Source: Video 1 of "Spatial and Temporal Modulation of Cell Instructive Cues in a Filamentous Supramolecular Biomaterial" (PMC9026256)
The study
The authors make a synthetic hydrogel from small squaramide molecules that assemble into filaments. Some carry a dithiolane group, so UV light can cross-link the gel, and some carry the cell-adhesive RGD peptide. They culture cells on or inside the gel and test how cross-linking affects them.

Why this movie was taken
It is one of a pair comparing cells inside gels with 0 or 5 min of UV. Going by file order and the supplementary list, this is the 0 min UV gel; nothing printed in the frames confirms it, so the condition is not fully certain. The cells are Hs578T human breast cancer cells expressing mCherry-LifeAct, which labels F-actin (presumably the magenta signal), embedded in 3D in gel probably of the 4.0 mM SQ/10SQ-DT/10SQ-RGD type. Single panel, time-lapse microscopy covering 0–24 h of culture. Frame interval and scale are not given.

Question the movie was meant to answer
What shape do the cells take inside this gel during the first day, and do their shape and position change over time?

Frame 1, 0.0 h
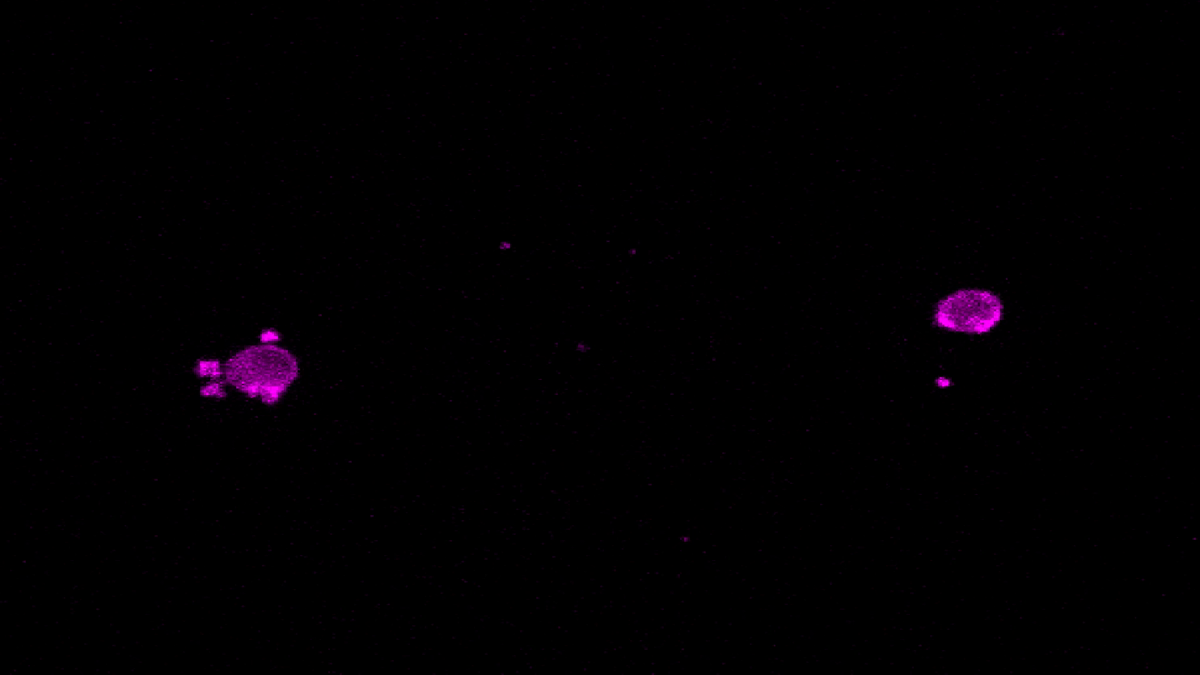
Two Hs578T breast cancer cells sit far apart in a gel of self-assembled squaramide filaments, with mCherry-LifeAct reporting their F-actin. In other work, this mesenchymal-like line spreads and crawls when integrins grip RGD and couple it to actin: polymerization pushes protrusions outward while myosin contracts the cortex. In 3D a cell must also find or make space, so progress depends on how firmly the filaments resist traction and how readily they yield. Dithiolane cross-linking should shift that balance; this gel has probably had no UV, leaving filaments held only by noncovalent bonds. The movie asks whether the cells can polarize and move here within a day.

At the start both cells are compact and without long extensions, as expected soon after detachment and embedding. One is a smooth oval whose LifeAct signal is strongest along part of its edge, suggesting an uneven cortex. The other has a rounded body with dimmer, diffuse signal, but several F-actin-rich knobs lie against or just beyond its margin, two of them apparently joined to it by faint bridges. These are probably blebs or short protrusions testing the surrounding gel, though shed fragments would look similar in one frame. Whether they extend, retract or stay put will help distinguish these.

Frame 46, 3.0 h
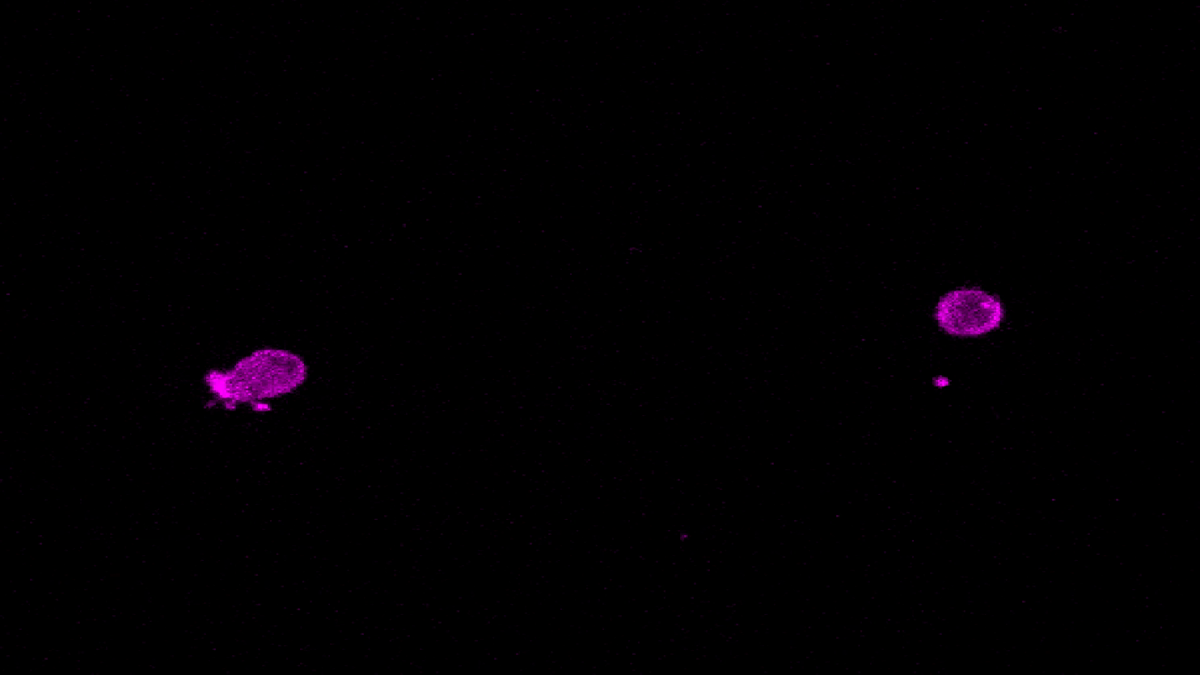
The more active cell has polarized its actin machinery, but it is not yet travelling. Within the first half hour its scattered F-actin knobs give way to branched lobes and fingers at one pole. These are drawn in by about 1.6 h, re-extend by 2.0 h and are gone again by 2.6 h, leaving a dense LifeAct cap. A second protrusion on the flank appears by 2.0 h, is prominent at 2.6 h and is mostly withdrawn by 3 h. This turnover makes shed fragments unlikely for most of the knobs.

Actin polymerization probably extends these fingers and myosin pulls them back when RGD adhesions, or the weakly held filaments beneath them, fail to bear load. The body has elongated slightly but barely moved, ending if anything a little away from the active pole, so that pole could be a front or a contractile rear.

The other cell stays rounded and in place, but it is not inert: it briefly puts out an F-actin-rich cone at about 2.3 h, which is gone by 2.5 h. It too can protrude in this gel, so the two cells differ so far in how often they protrude and how long each protrusion lasts rather than in whether they can.

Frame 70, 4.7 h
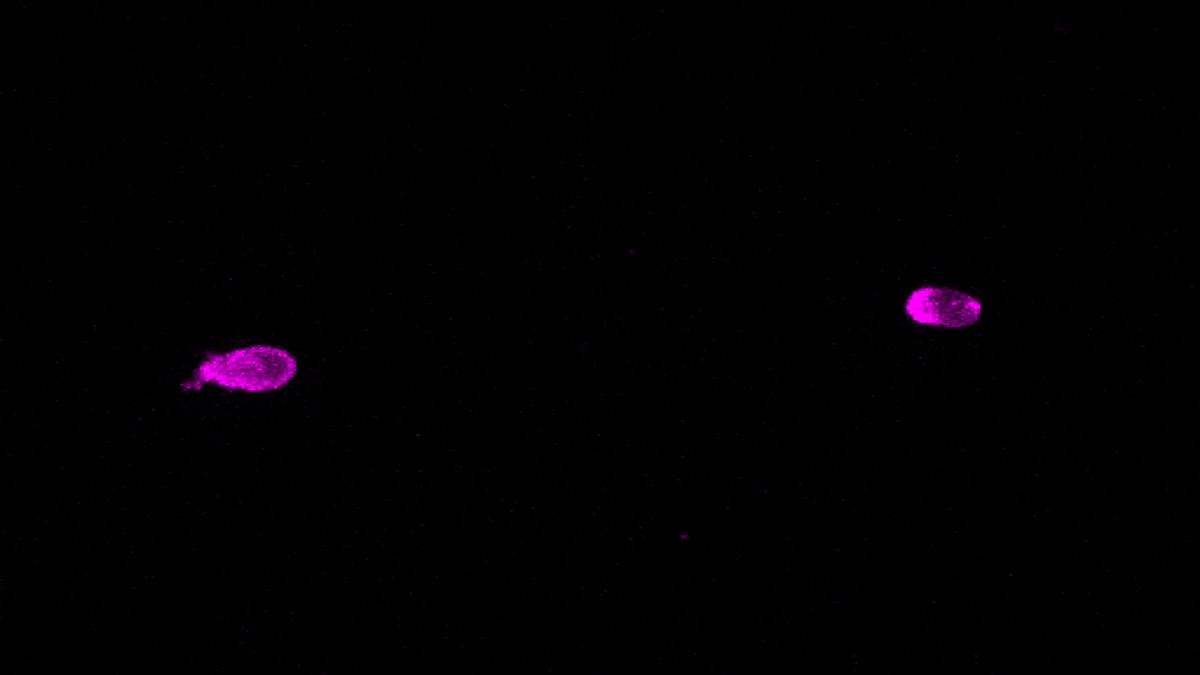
The rounded cell has now broken symmetry and begun to move. Its F-actin stays spread around the cortex until about 4.2 h, by which time the whole cell has already edged roughly a seventh of a body length toward its future front. By 4.4 h LifeAct concentrates at two opposite poles, and by 4.7 h one pole dominates as a broad, smooth cap. The cell narrows and lengthens, its rear edge follows, and its total shift reaches about 0.4 body length, so the capped pole is the front even though the first displacement came before the cap. Dense actin there suggests polymerization pushing forward, with myosin probably drawing up the rear; a bleb that had already rebuilt its cortex remains possible, since blebs form and re-coat faster than these frames sample. The earlier contrast between the cells was therefore at least partly one of timing.

The other cell loses its flank protrusions but keeps remodelling the same pole: a dense cap near 3.8 h splays into several knobs at 4.2 h, then gives way to a tapered nose with a short process. Its body realigns and edges slightly toward that pole, weakly favouring a front whose grip is still poor.

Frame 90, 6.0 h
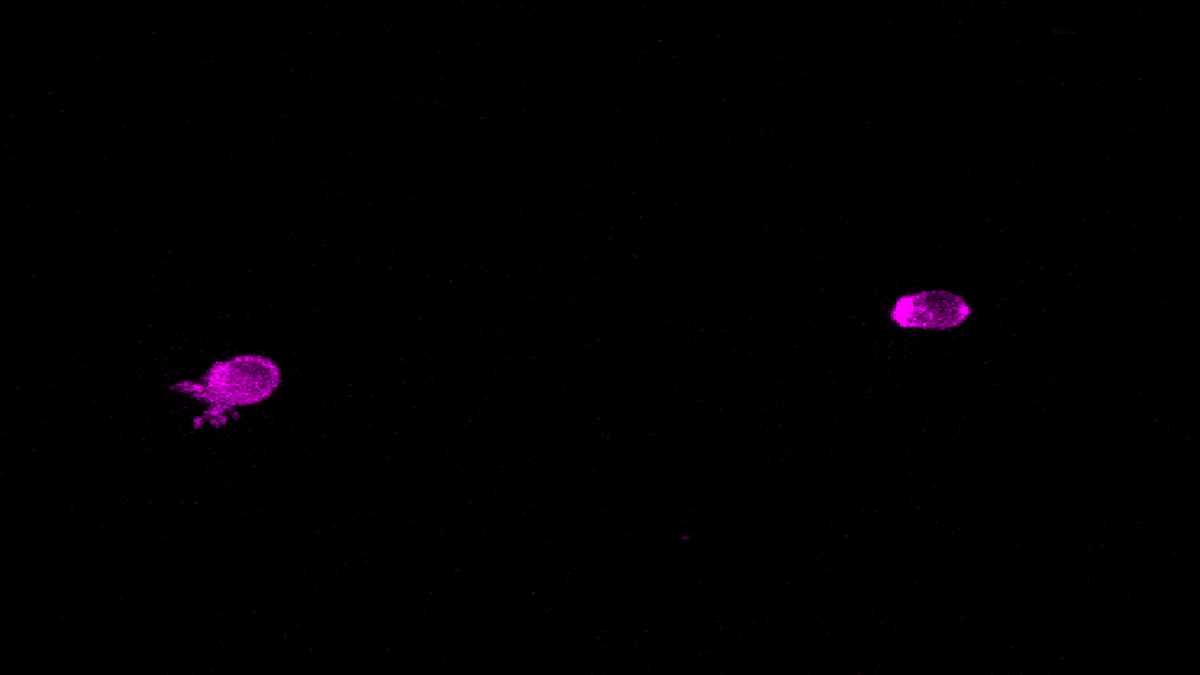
The smoothly capped cell now advances in an extend-then-retract cycle. Between 4.7 and 5.3 h its F-actin cap moves forward while the tapered rear stays put, so the cell lengthens. By 5.5 h the rear has let go and begun to follow: the front gains about a fifth of a body length and the rear about a tenth. The cap's persistence makes a single passing bleb unlikely. The LifeAct spot at the rear tip probably marks contractile actin or a last adhesion.

The other cell first gathers dense F-actin into a lobe set off from its body by a slight neck, while its rounded end shifts backward. Between 5.5 and 5.8 h the lobe gives way to two branched protrusions. The body then shortens, rounds and moves toward them, its rear covering roughly a quarter of a body length. This strengthens the case that the pole is a front; branches that grip the gel while myosin shortens the cell would explain it. Debris in the field barely moves, so drift is unlikely to account for either shift.

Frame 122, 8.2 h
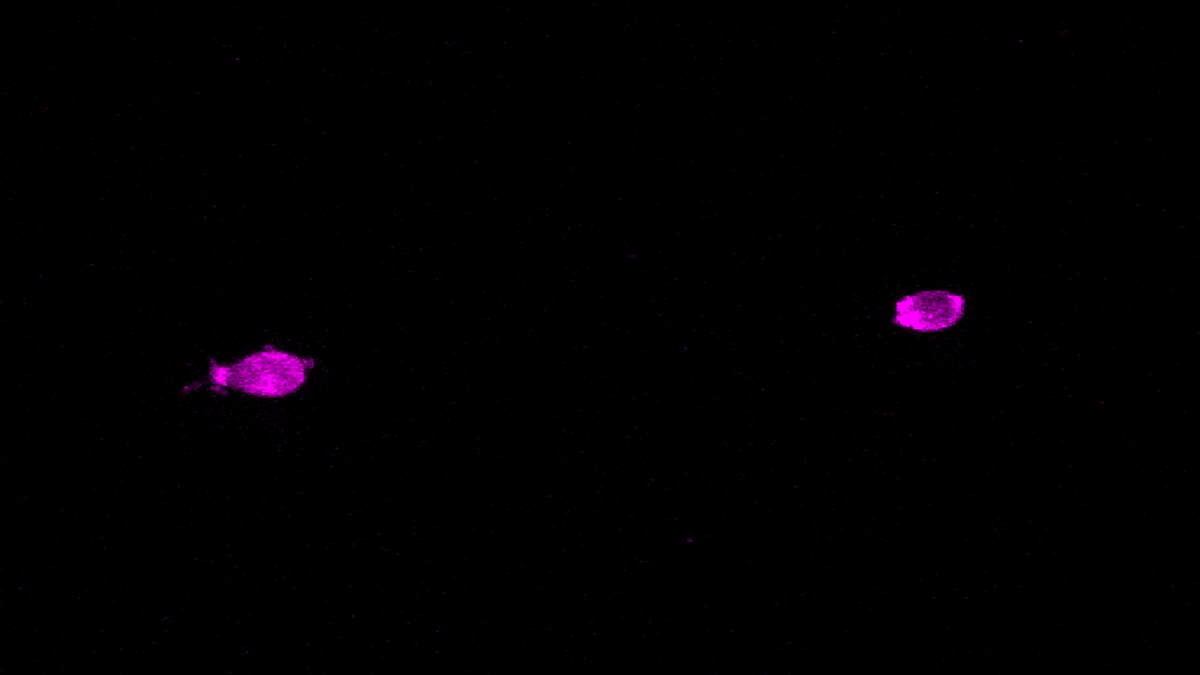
The branching cell has lost its front and reversed direction. F-actin gathers at the base of its two protrusions at 6.3 h, and by 6.7 h both are gone and the cell is nearly round, with one small flank knob. At 7.4 h a tapered protrusion appears at the former rear; it is replaced by short processes by 7.8 h, as the body shifts that way, gaining about half a body length by 8.2 h. The old front, then, was only temporary, not the settled front suggested earlier. Its pole now forms a dense LifeAct neck with thin outlying strands, perhaps a contractile tail still tethered to gel, or a renewed protrusion competing with the new side. Probably the earlier branches never secured enough grip to stabilize polarity.

The capped cell stalls. Its cap splits into two lobes by 6.7 h while its rear draws in slightly, shortening it without forward gain. The cap may be meeting resistance or slipping. By 8.2 h LifeAct is also broader at the rear, so its polarity may be weakening.

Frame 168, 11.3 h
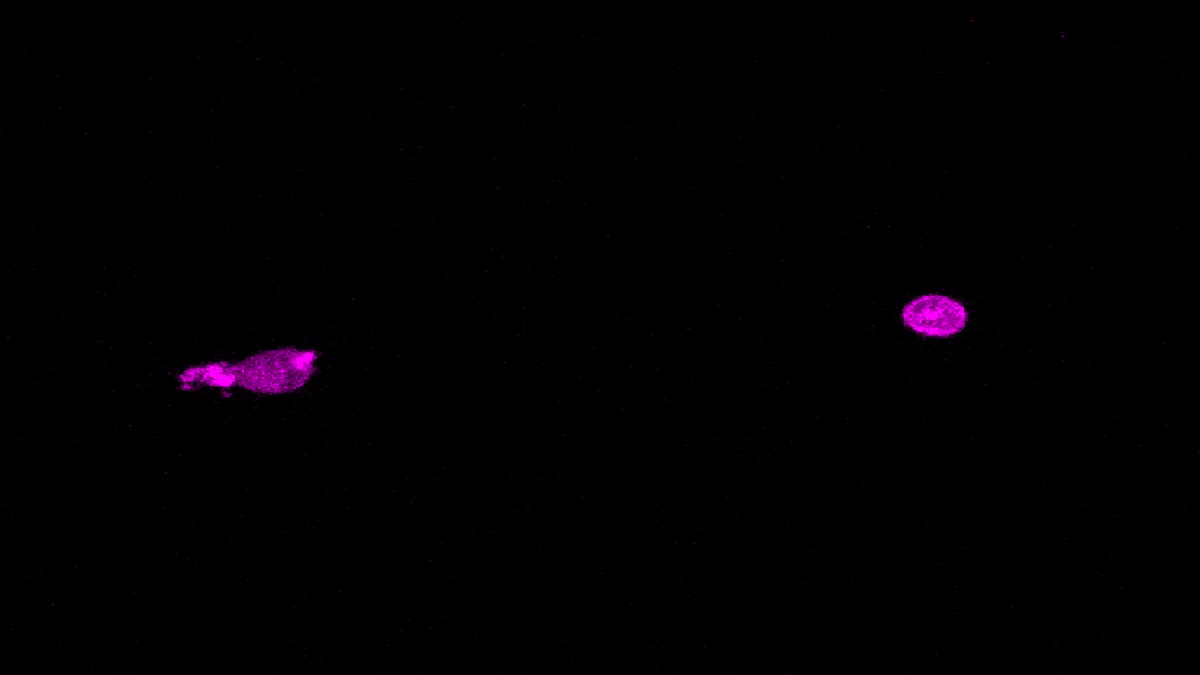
The branching cell has become bipolar, with two competing protrusive ends and almost no net travel. The LifeAct-rich neck left at its old front repeatedly branches, thins and regrows between 8.7 and 10.2 h. This favours a renewed protrusion over a passive contractile tail. The opposite pole turns a small knob into a forked, then club-shaped protrusion by 10.2 h, which withdraws into a dense cap by 11.3 h. The body stays nearly in place throughout, so the earlier reversal has not continued. Probably both ends pull on the gel, but neither holds adhesion long enough to win, or the filaments yield before the body can be drawn forward.

The capped cell has lost its polarity. Its leading F-actin cap persists to 9.2 h, then disperses as the front edge draws back. By 10.2 h the cell is rounder, and by 11.3 h LifeAct forms an even cortical ring with a central patch. Its advance has ended with a slight backward shift, so polarization was reversible here, perhaps for lack of stabilizing adhesion.

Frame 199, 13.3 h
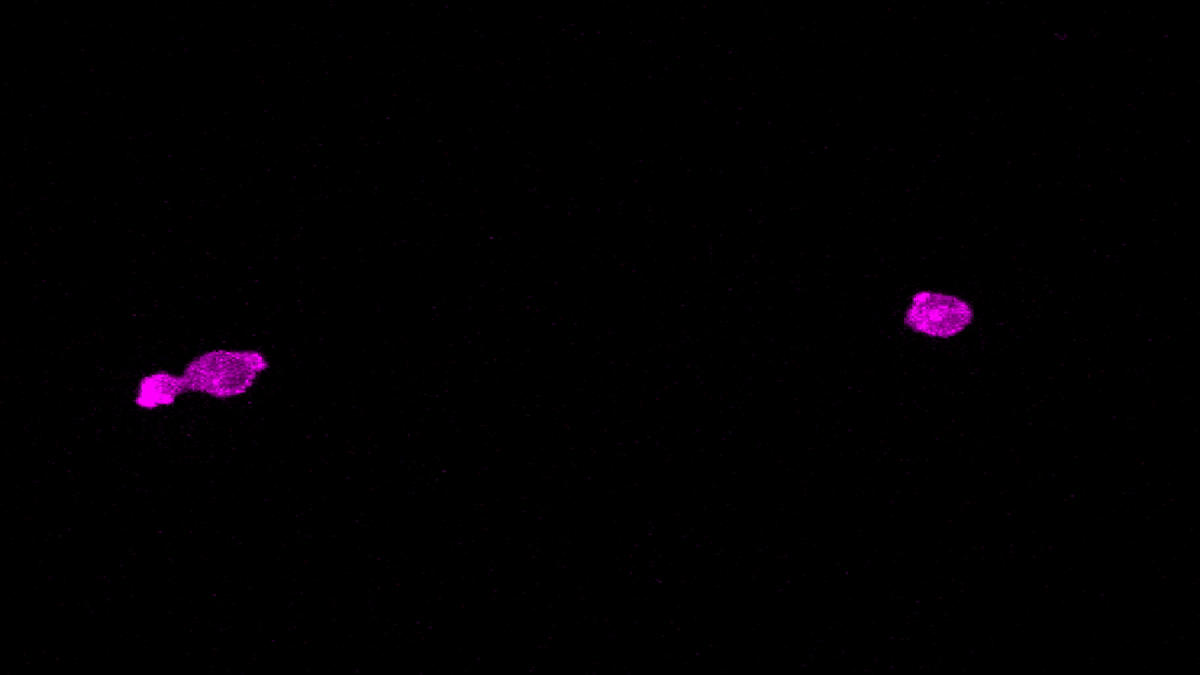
The branching cell has resolved its tug-of-war in favour of its old front, making its clearest advance so far. The LifeAct-rich neck there stretches by 11.9 h into a dense lobe on a thin stalk, and the lobe grows and moves outward until about 13.0 h. The opposite pole branches into knobs at 11.9 h, but these reduce to one thin process by 12.7 h. The body creeps toward the lobe throughout, covering more than a third of its length while the rear process still holds. At 13.1 h the lobe slips back by about a fifth of a body length and the rear process shortens into stubby knobs; by 13.3 h the rear draws in, the stalk shortens and the body jumps forward by nearly another third of its length. Net gain is about two-thirds of a body length, so the end that seemed unable to win has now held long enough to do so.

Probably the lobe anchors in the gel, though not perfectly, while actomyosin hauls the bulky, presumably nucleus-containing body toward it, slowly against the rear tether and then quickly once the tether gives.

The other cell stays rounded and nearly in place with cortical F-actin. Its small new edge knob at 13.3 h could be a bleb or an early protrusion.

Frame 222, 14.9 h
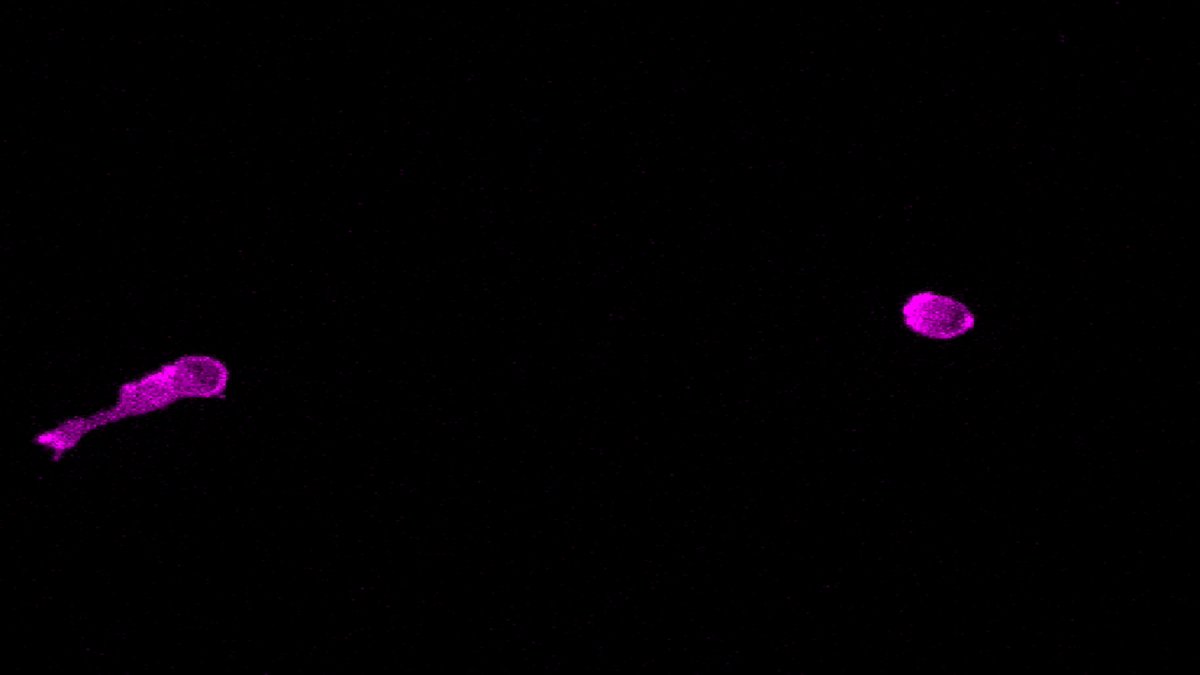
The branching cell now leads with one dominant protrusion, but its front outruns its body. As the rear knobs collapse by 13.6 h the body makes another short jump, about a quarter of its length, and leaves a tiny spur on its rear flank fixed to one spot in the gel. The dense lobe becomes an arm that forks at 13.9 h and carries several branches shortly after. By 14.4 h one slender process dominates, ending in a small F-actin-rich tip that splits again by 14.9 h. This looks like probing followed by selection of one path, with actin polymerization probably driving extension. Over the interval the tip gains about two body widths while the rear barely moves after 13.9 h, so the cell lengthens by roughly half.

Cell contents seem to move forward too: a swelling forms ahead of the rounded, dim-centred rear by 14.6 h. That rear probably holds the nucleus, either caught at a constriction or held back by adhesion, with LifeAct at the junction perhaps marking contractile actin and the spur perhaps marking one such adhesion.

The other cell resorbs its knob and stays put. LifeAct concentrates at one end by 14.9 h, with a smaller spot opposite, possibly the start of repolarization.

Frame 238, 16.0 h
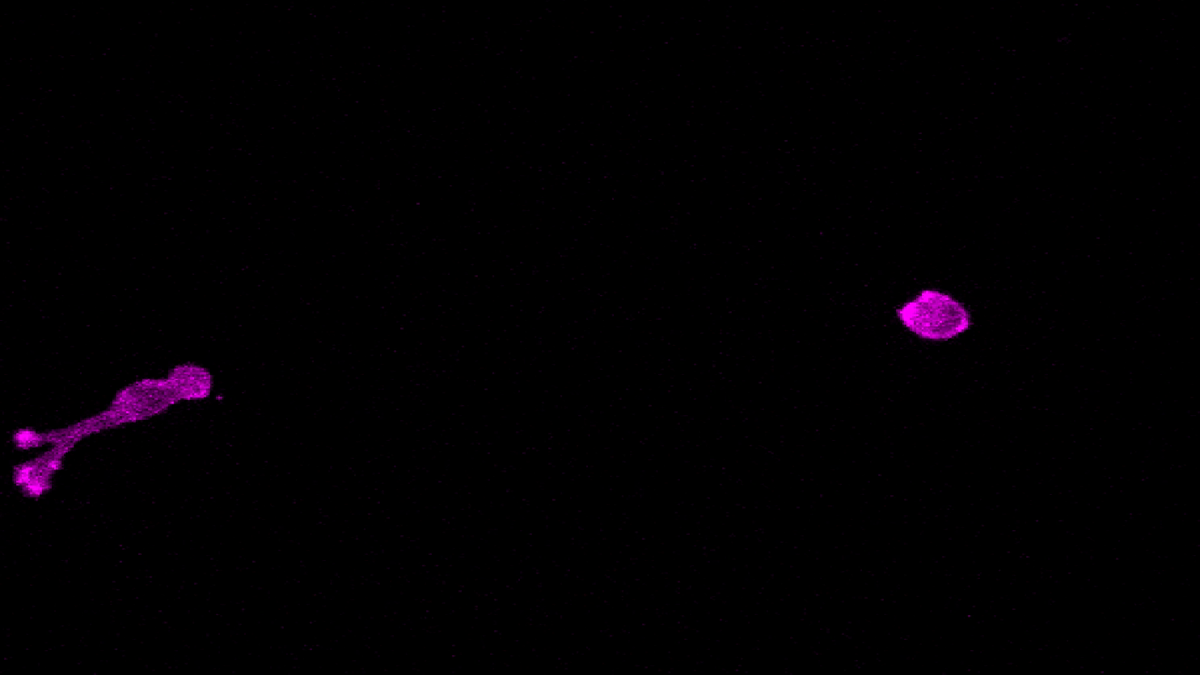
The branching cell is drawing its bulk forward through a narrow waist while its front divides between two paths. The dim zone that filled the rounded rear, probably the nucleus, reaches the waist by 15.4 h and lies in the swelling ahead by 15.8–16.0 h. The rear shrinks and loses its dim centre, and the LifeAct at the junction fades. This supports a nucleus squeezed through a constriction, perhaps by actomyosin, though redistributed cytoplasm could look similar. The rear edge advances about a third of a body width. The flank spur stays where it has been since 13.6 h, is joined to the retreating rear only by a faint bridge at 15.3 h, and stands alone as a small LifeAct-positive remnant by 16.0 h. It is probably membrane pulled out and torn off at a firm adhesion; a vesicle forming at the tip of a retraction fibre, as other migrating cells leave behind (PMC11473597), would look the same.

At the front, the tip broadens, bursts into several fingers by 15.4–15.6 h, then keeps two arms with F-actin-rich ends. Both arms probably still probe or grip the gel, so selection of one path at 14.9 h was only temporary.

The other cell keeps LifeAct at both poles and becomes more angular, but barely moves; its repolarization remains tentative.

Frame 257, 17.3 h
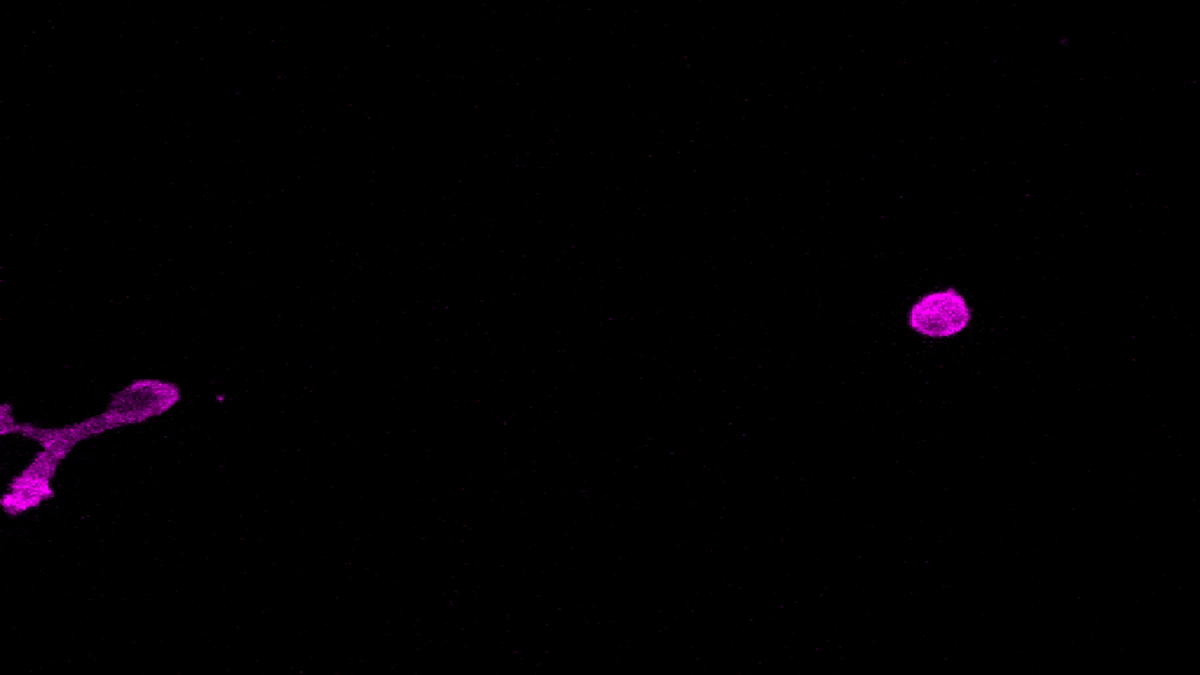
The branching cell has finished emptying its rear but has not settled on a front. Its trailing bulb shrinks steadily from 16.2 h and merges with the swelling by about 17.1 h, erasing the waist. The rear edge gains nearly a body width while the torn-off remnant stays put, so this is true retraction. The dim oval, now more clearly outlined by LifeAct, hardly advances, which strengthens its reading as a nucleus already through the narrow site. Cortical contraction probably drove the remaining cytoplasm past it; the nucleus may now be waiting at the slender neck ahead.

Both arms persist. One branches at 16.2–16.4 h, draws in to a dense F-actin cap by 16.9 h, then re-extends; the other lengthens out of view, so which arm pulls harder cannot be judged. Gripping two paths may hold the nucleus at a standstill.

The other cell loses its LifeAct poles and rounds up by 16.6 h, so its tentative repolarization failed.

